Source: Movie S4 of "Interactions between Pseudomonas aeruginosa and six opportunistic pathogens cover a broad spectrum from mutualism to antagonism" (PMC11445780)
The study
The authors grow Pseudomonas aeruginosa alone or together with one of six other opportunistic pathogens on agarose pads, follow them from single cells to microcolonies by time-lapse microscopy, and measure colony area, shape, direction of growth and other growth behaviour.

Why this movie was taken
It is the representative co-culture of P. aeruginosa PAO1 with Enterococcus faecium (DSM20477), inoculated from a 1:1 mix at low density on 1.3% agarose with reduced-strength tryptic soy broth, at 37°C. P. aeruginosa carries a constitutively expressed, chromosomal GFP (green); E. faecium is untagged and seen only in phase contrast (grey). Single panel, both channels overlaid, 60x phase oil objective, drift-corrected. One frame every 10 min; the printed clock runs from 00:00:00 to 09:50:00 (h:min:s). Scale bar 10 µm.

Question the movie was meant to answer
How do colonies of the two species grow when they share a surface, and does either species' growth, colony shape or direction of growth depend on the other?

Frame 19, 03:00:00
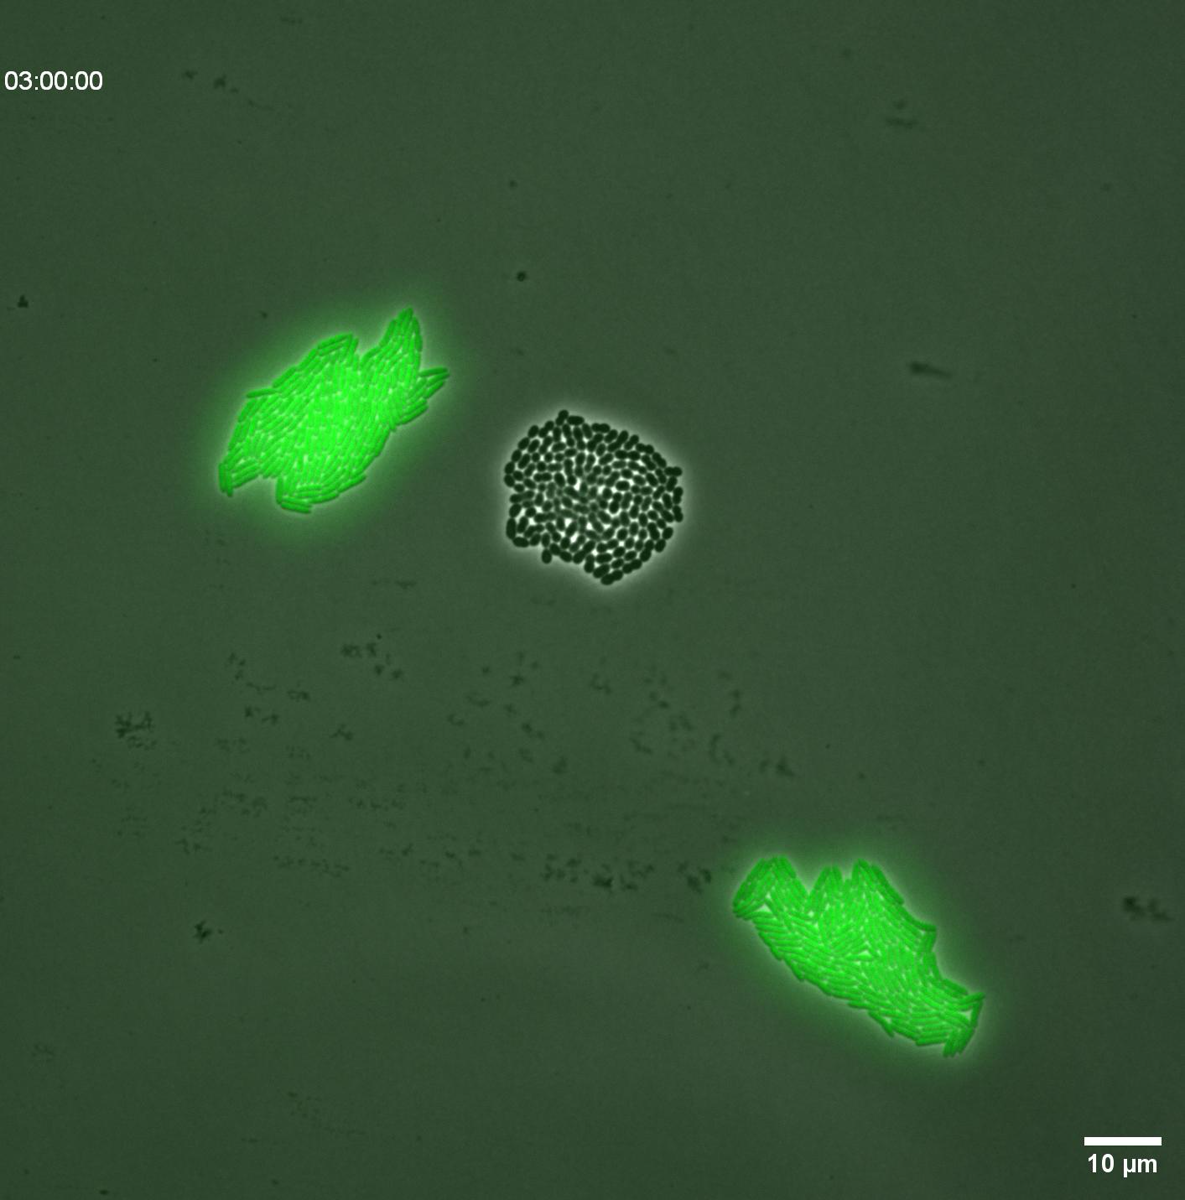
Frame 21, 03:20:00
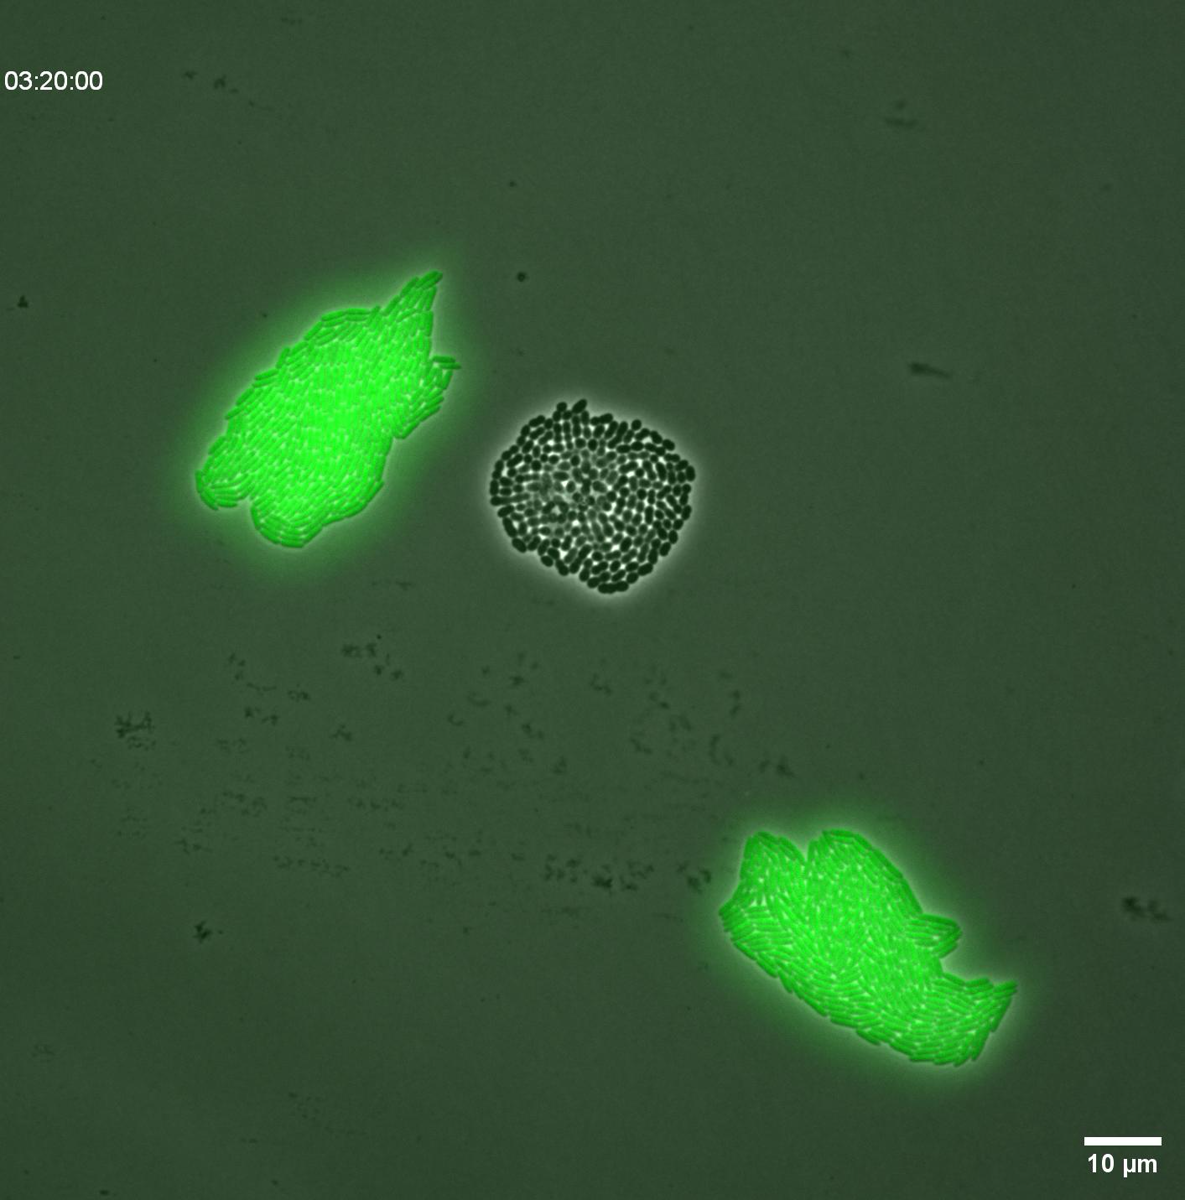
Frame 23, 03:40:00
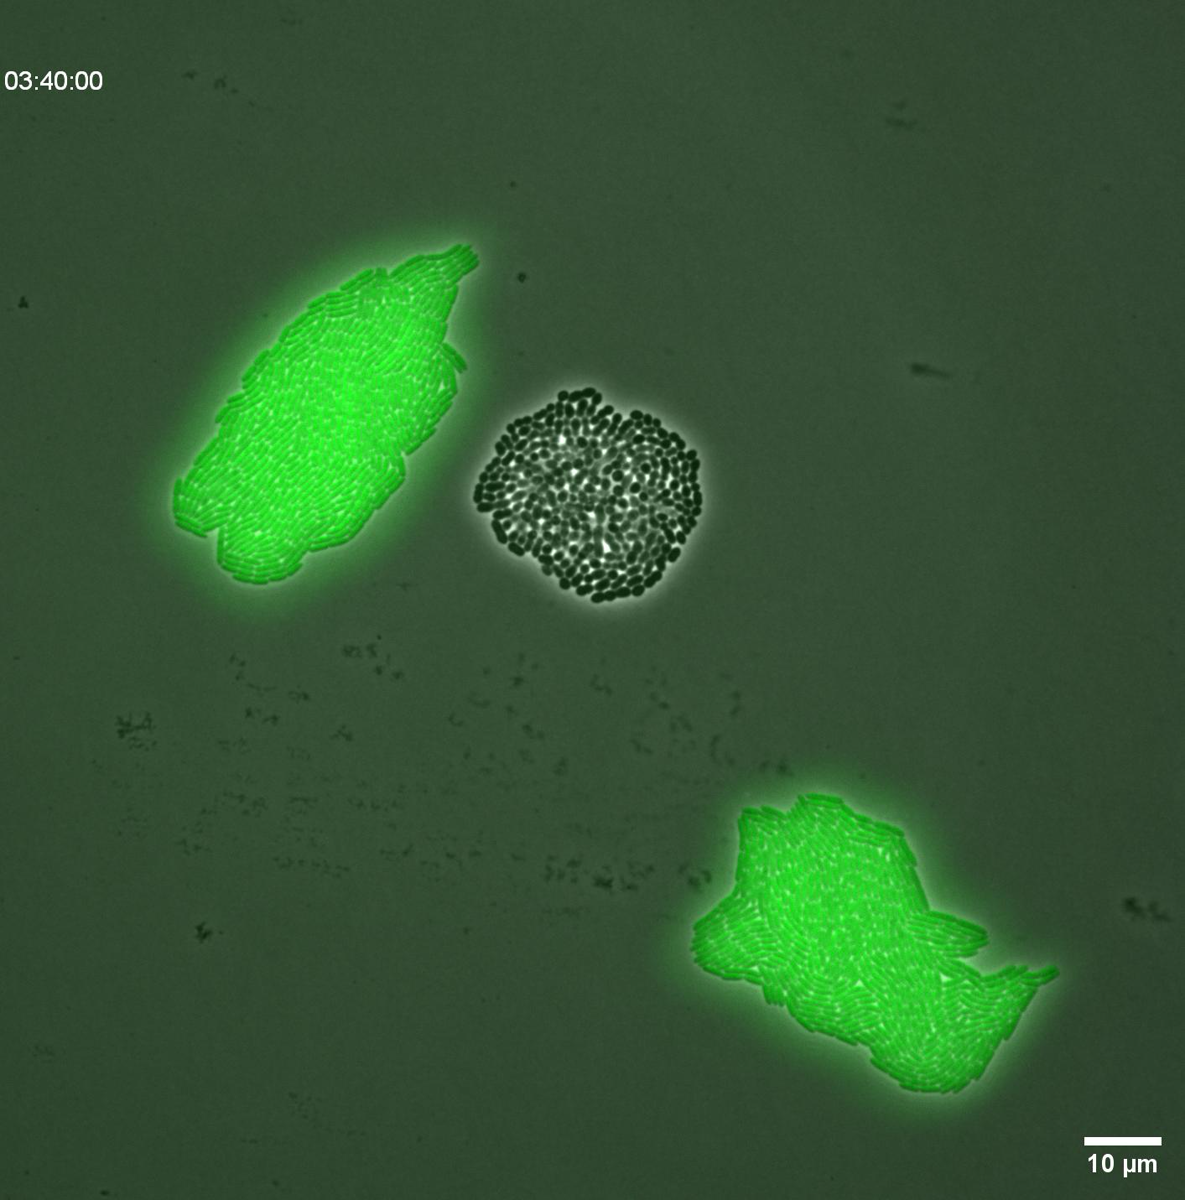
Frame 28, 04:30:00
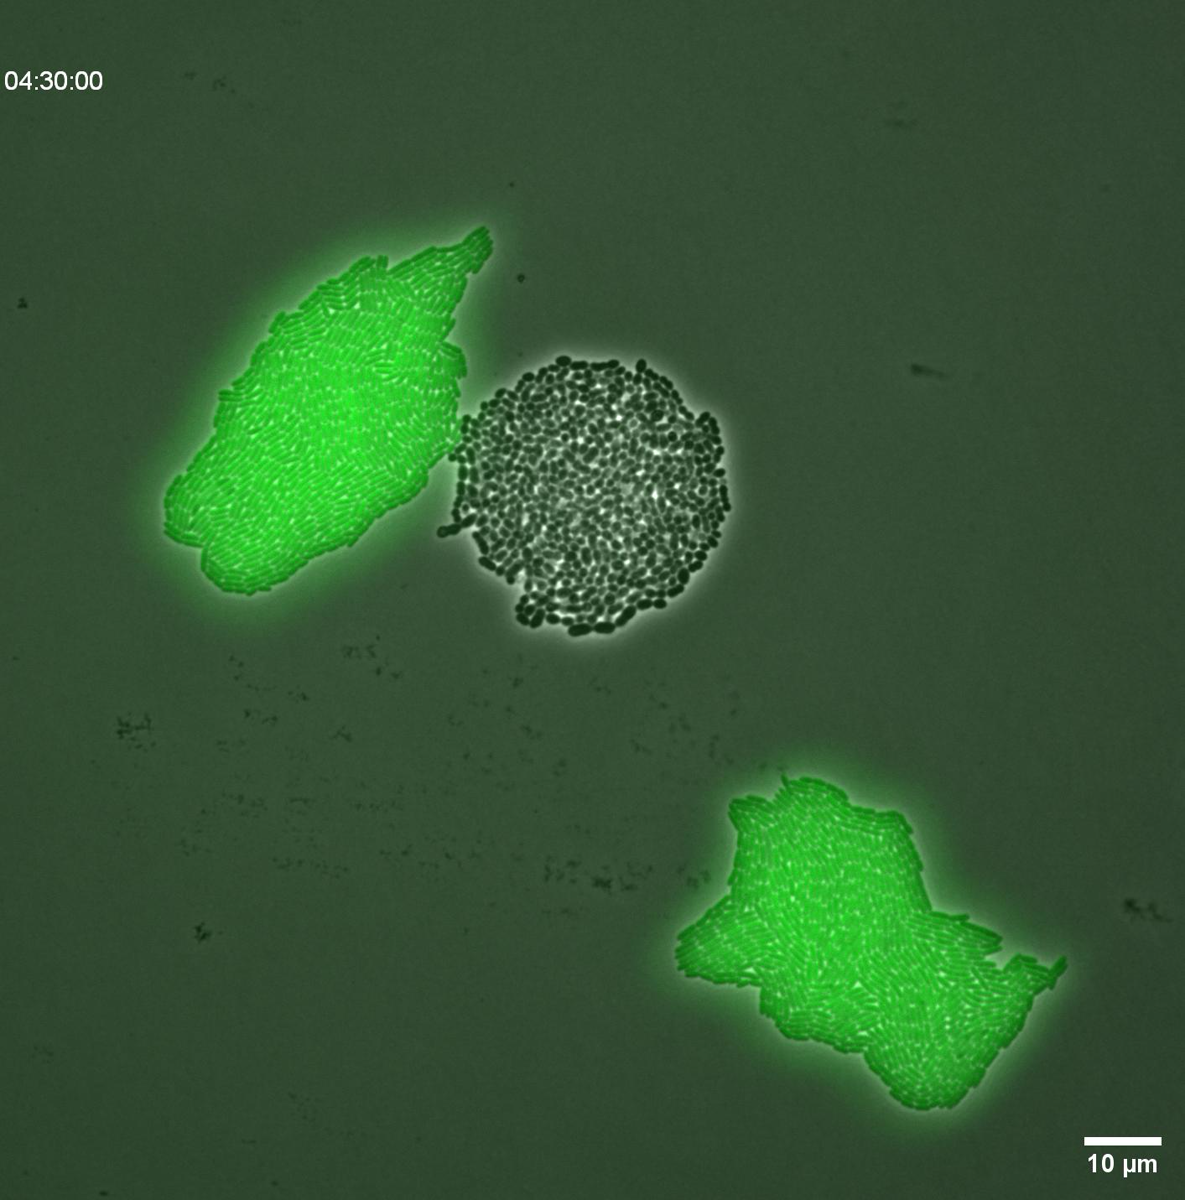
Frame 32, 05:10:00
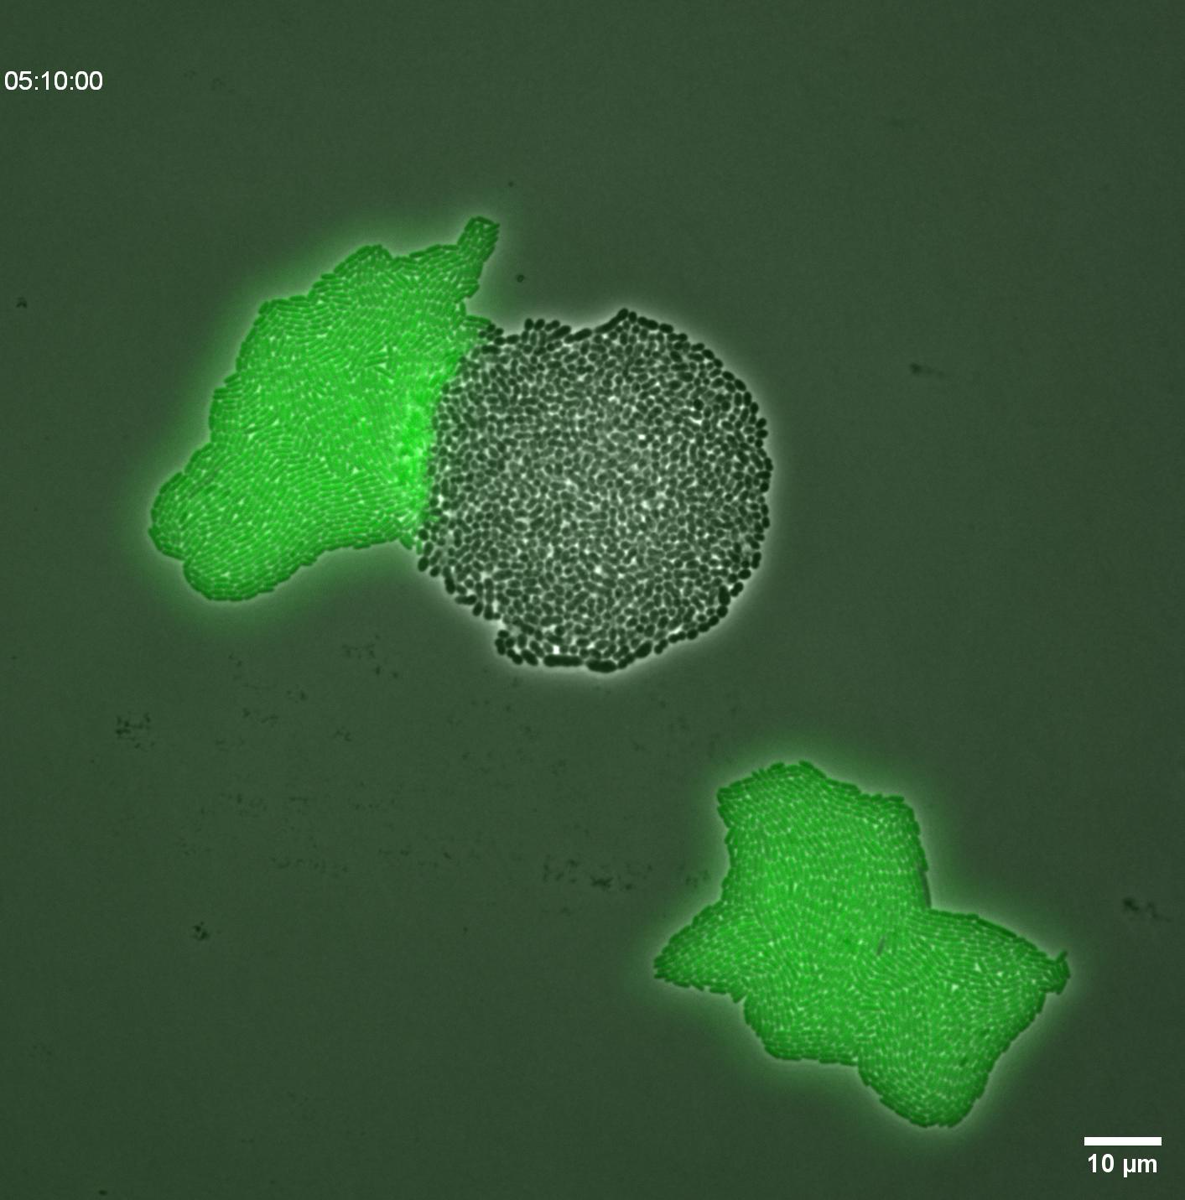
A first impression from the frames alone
Two separate P. aeruginosa colonies slow together within about 20 minutes, before contact, while E. faecium keeps expanding. Seen: spreading falls from about 18% to about 2% per 10 minutes just after 03:40 in both colonies, although they lie at different distances from E. faecium and are not touched. GFP begins to dim in both at about this time. E. faecium still expands about 1.5-fold over the same 50 minutes. Known: P. aeruginosa depends largely on respiration, whereas E. faecium can ferment and releases lactic acid. Inference: a shared limit such as oxygen, a preferred nutrient or acid would affect both rod colonies together and could spare the fermenter. Similar breaks in the study's other co-cultures argue against an effect peculiar to E. faecium. Rods may also be shortening while still dividing, so area may exaggerate the slowdown.

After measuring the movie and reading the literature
Separate Pseudomonas colonies brake together, before any contact
Two Pseudomonas colonies at different distances from an Enterococcus colony both dropped from fast to almost no spreading within the same 20 minutes while Enterococcus kept growing, and in all five movies with more than one measurable Pseudomonas colony they braked within minutes of each other, which points to something running out across the shared surface, perhaps oxygen, though that cause was not tested.

What is missing comes first: oxygen, nutrients and pH were never measured, no monoculture movie exists, and each partner is represented by one field. The cause is therefore inferred.

What is seen is firm. Two P. aeruginosa colonies double about every 31 minutes until 03:30, then fall from 22% per 10 minutes to 17, 4-5 and 2%. Both fits break at 217 minutes, with a kink far better than a smooth curve. One colony lies about 7 µm and the other about 30 µm from E. faecium, and contact is 40 minutes away. E. faecium grows 1.5-fold over the next 40 minutes, though it had itself slowed by half about an hour earlier. The rods later resume at 4-6% before levelling. Junction-spot density rises across the break, so rods probably shortened and area exaggerates its suddenness.

Repetition: all ten P. aeruginosa colonies measured in the five other movies slow. Counting this movie, synchrony holds in 5 of 5 fields with two or more colonies (11 colonies), to within 5.5 minutes, at 128-132 minutes with E. coli, 102-105 with K. pneumoniae, 166-172 with A. baumannii and 261-264 with B. cenocepacia. The S. aureus case is a single colony and gradual, about 190 minutes; an earlier estimate of 203 came from a tracking fault. Since times differ between fields while colonies of different size and contact agree within one, a shared limit is well supported.

Oxygen is the leading candidate at about 55%. Four of four A. baumannii colonies, obligate aerobes, nearly stop; one E. coli and one K. pneumoniae colony, fermenters, dip and recover as the rods stop; GFP stops accumulating. Against it: E. faecium shows no clear dip and S. aureus could not be read, so only 2 of 4 fermenters support it; A. baumannii brakes 5-10 minutes before the rods; B. cenocepacia was unmeasurable; air channels were provided; and K. pneumoniae in the same frame left monoculture fitness unchanged. Exhaustion of a preferred nutrient remains a serious rival.

The paper plots averaged plateaus (Fig. 3B), and the monoculture mean bends similarly (Fig. 2B). Figs 4-6 give fitness, directionality and shape, not timing. In the parts read it discusses secreted compounds and volatiles. Loss of oxygen in sealed pads is already in print. What is left as new is the sharp, field-wide simultaneity. Its use is cautionary: some fitness differences may reflect when a shared resource runs out. Nitrate, gas-permeable pads or an oxygen sensor would decide.

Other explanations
1. Shared preferred nutrient exhausted, with diauxic switching: about 30%. For: sharp, synchronous, followed by slower second growth; fits the E. coli and K. pneumoniae dips as switching too, and the 5-10 min lead of A. baumannii. Against: needs exhaustion to hit both species within minutes in three movies, and A. baumannii to stop while P. aeruginosa goes on at about 8%. Not separable without supplementation.
2. Acid from E. faecium as cause of the break: about 5%. Against: same time at 7.3 and 30.5 µm, and similar breaks beside A. baumannii and B. cenocepacia. Possible for late GFP fading. pH unmeasured.
3. Secreted toxin, volatile or contact effect of one partner: about 4%. Against: seen with all six partners and without contact. A diffusible self-signal of P. aeruginosa is not excluded but should track local biomass.
4. Colony-size limit: about 2%. Against: 44 to about 900 µm² at break; colonies of unequal size break together (E. coli movie 46 and 71 µm²).
5. Reductive division: contributor, not cause; junction-spot density rose 15-37% at the break.
6. Focus, threshold, temperature or display artefact: about 2%. Against: stable background and sharpness; three thresholds agree; different times in different movies.

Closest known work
Nearest opened: PMC11445780 (source): same movies and averaged plateau. Left as new: colony-by-colony sharp break, synchrony inside a field (5 of 5), and its timing differing between fields.
PMC3073907 (opened at passages): states that sealed agar pads lose oxygen gradually and may affect aerobic cells. Same proposed cause; no P. aeruginosa, partner or synchronous break.
PMC8426923 (opened at passages): same laboratory, similar pads with oxygen channels, P. aeruginosa with S. aureus; passages read do not describe it, and its movie analyses were not opened.
PMC11796420 (abstract opening only): E. faecalis with P. aeruginosa, a different question. Other search hits were not opened; absence from print is not established.

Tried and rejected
A check returned nothing; redone as a check. Upper-colony and E. faecium areas after about 06:20 unusable. Rod-length segmentation failed. A check had a threshold reset at the join between backward and forward tracking (185-190 min), a false jump that moved the S. aureus break to 203 min; corrected in a check-192 min and gradual (170-210 min), so this case is not counted as sharp. A self-adjusting threshold lost 3 colonies outright (E. coli touching, 2 A. baumannii at some thresholds) and part of others; its non-converged fits are discarded and a check replaces them. S. aureus, B. cenocepacia and late E. coli partner areas are not usable. Colony-size trigger and focus or threshold artefact were tested and rejected; an acid gradient is disfavoured by distance only.

